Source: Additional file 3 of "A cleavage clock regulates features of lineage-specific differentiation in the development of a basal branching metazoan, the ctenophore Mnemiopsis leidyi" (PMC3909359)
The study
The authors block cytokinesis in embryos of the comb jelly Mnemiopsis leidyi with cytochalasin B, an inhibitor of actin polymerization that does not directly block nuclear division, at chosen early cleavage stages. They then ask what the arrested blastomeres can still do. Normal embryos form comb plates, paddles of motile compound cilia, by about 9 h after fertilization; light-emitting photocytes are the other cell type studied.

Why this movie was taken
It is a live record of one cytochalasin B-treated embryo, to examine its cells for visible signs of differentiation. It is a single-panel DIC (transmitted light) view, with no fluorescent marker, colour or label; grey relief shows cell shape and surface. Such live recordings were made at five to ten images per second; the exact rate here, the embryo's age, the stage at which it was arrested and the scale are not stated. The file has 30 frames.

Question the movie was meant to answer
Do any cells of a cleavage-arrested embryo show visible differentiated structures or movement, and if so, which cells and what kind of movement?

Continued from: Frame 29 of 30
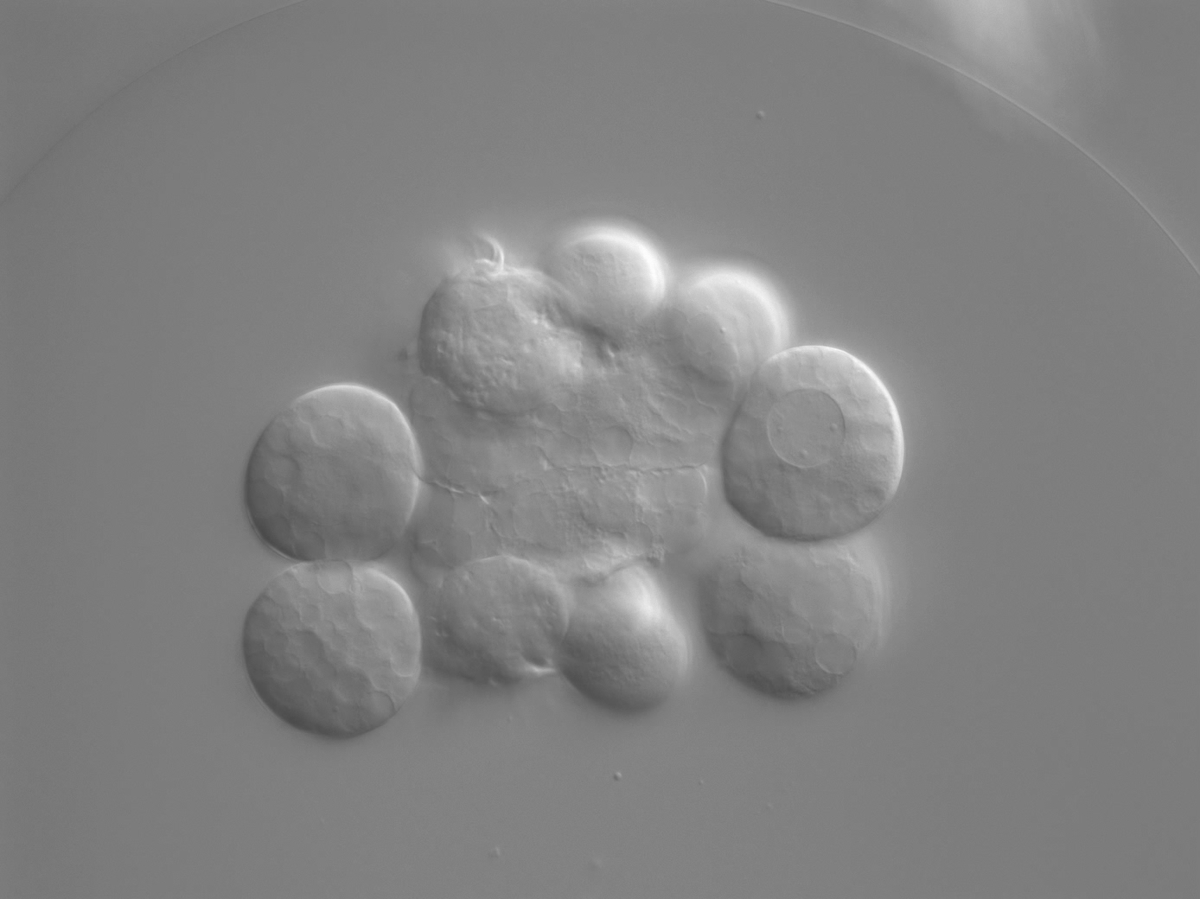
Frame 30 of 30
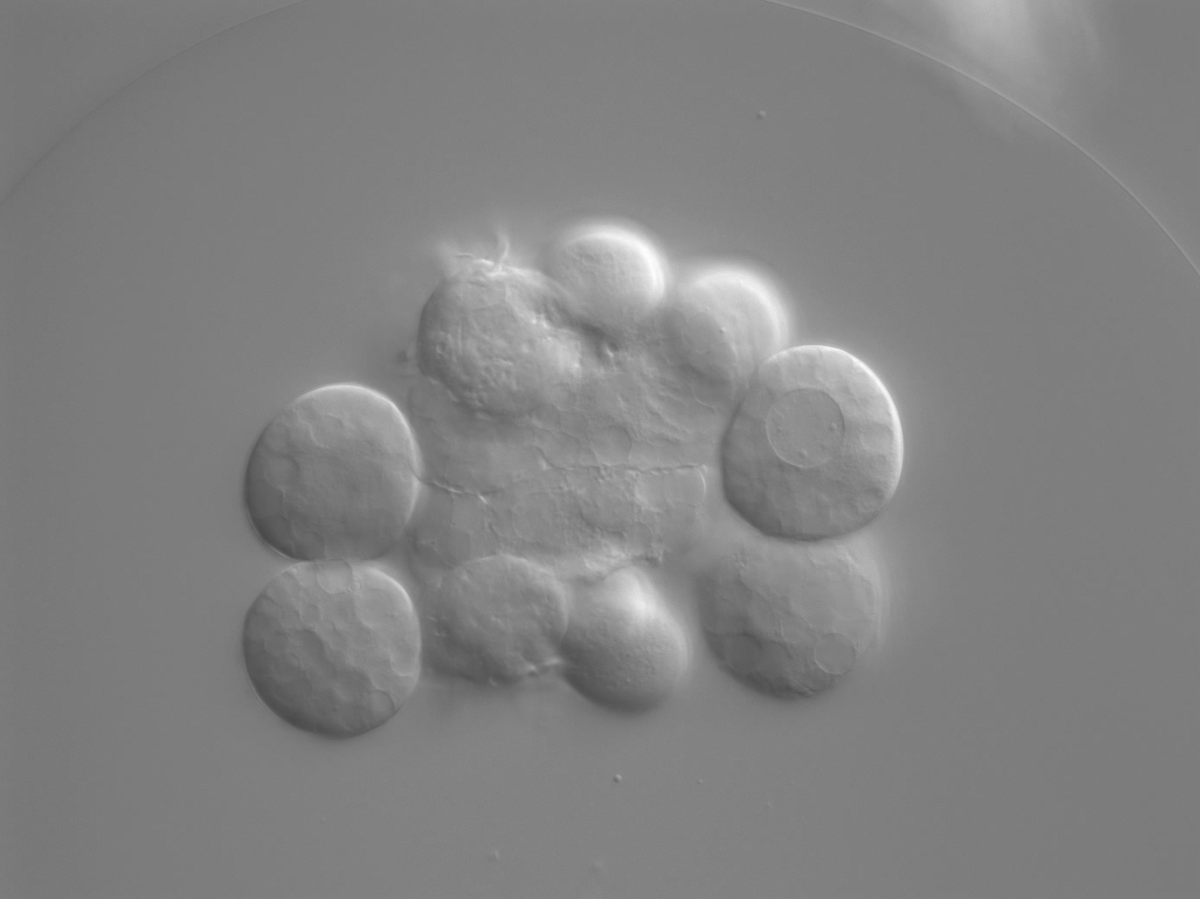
The rough cell is still bending its cilia as the recording ends. The bundle that was hooked in frame 29 opens in frame 30 into an upright, gently S-curved strand, while a finer strand lies low at the far end of the fringe. The curve changes while the base stays put, which again favours active dynein-driven bending over passive drag.

The opposite cell keeps its main bundle low, pointing toward the round neighbour. That neighbour's surface features shift again, while the yolky cells on either side hold their positions to within about a pixel and do not turn.

Across the movie, two blastomeres show repeated, uncoordinated ciliary beating, while the yolky cells show none. The ciliary program can therefore produce working axonemes despite arrested cleavage. The two cells flanking one of the ciliated cells also turned in opposite senses, so the beating probably delivers real mechanical force. Inherited cytoplasmic determinants probably restrict ciliation to these cells, but lineage was not traced here.

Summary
This cleavage-arrested embryo runs a ciliary program in particular blastomeres without dividing its cytoplasm. Cytochalasin B disables the actin contractile ring, but ciliary axonemes are built from microtubules and bent by dynein, so beating is possible. The frame interval is unstated; at five to ten images per second, 30 consecutive frames would span about 3–6 s.

In frame 1, the rough-surfaced cell carries a fringe, and a cell on the opposite side carries a marginal tuft. Both change posture within frames 1–5. The tuft splays into parallel strands in frame 9, when the rough cell's far flap also stands up. From frames 14 to 17, the rough cell raises, bends and lowers its strands; in frame 19 a separate fine strand stands upright with a hooked tip. The opposite cell's main bundle repeatedly folds and extends, and lies low at frames 25 and 30. The rough cell ends with an upright, S-curved strand. The two cells show no fixed phase relation. Meanwhile the two cells flanking the tufted cell turn in opposite senses: a large yolky cell by about 20 degrees, mostly before frame 21, and the round neighbour throughout. Free particles travel little.

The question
Yes: two blastomeres on opposite sides of the cluster bear motile cilia, probably bundled as in comb plates but not ordered into a plate. The movement is repeated, active bending. Frames 1–5, 9, 16 and 27–30 show it for the rough cell; frames 5, 9 and 19–21 show it for the opposite cell. No cilia are visible on the smooth yolky cells, although cilia outside the focal plane could be missed. Yolk itself does not exclude ciliation: in another arrested embryo of this study (Additional file 5), a cell packed with such compartments bears beating cilia.

The movie answers the question clearly for motile cilia, but only partly for differentiation overall. It does not identify photocytes, trace lineage, or confirm comb-plate ultrastructure. One embryo without a control cannot show how general the result is. The study's companion recording of a labelled, arrested embryo reports cilia only on cells of the e1 lineage (Additional file 7), which supports inherited fate as the reason that few cells are ciliated.

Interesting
1. Separate bundles on the rough cell rise and fall out of step (frames 18–19 and 27–30). Arrested cells may build several ciliary units without the alignment that couples a plate. Confidence is moderate, given undersampling. High-speed imaging, tubulin staining and electron microscopy would test it.

2. The cells on either side of the tufted cell counter-rotate like gears, their facing sides moving outward. The yolky one turns about 1 degree per frame at first, slows, and has stopped by frame 25; the other three yolky cells do not turn appreciably. The round neighbour also shifts outward from the cluster. Ciliary sweeping between the two cells is the likely cause; hidden cilia or loosening contacts are alternatives. The rotation is certain, its cause is not. Focal stacks and reversible ciliary arrest would separate these.

3. One yolky cell holds a large clear sphere with small inclusions, which stays fixed within the cell from frame 1 to frame 30. It is probably a vacuole or yolk compartment, since cells of another arrested embryo, including a ciliated one, contain several similar clear spheres (Additional file 4); an enlarged nucleus formed by continued DNA replication is less likely. Confidence is low to moderate. DNA and nuclear-envelope staining would decide, and comparison with untreated embryos would show whether the drug causes it.

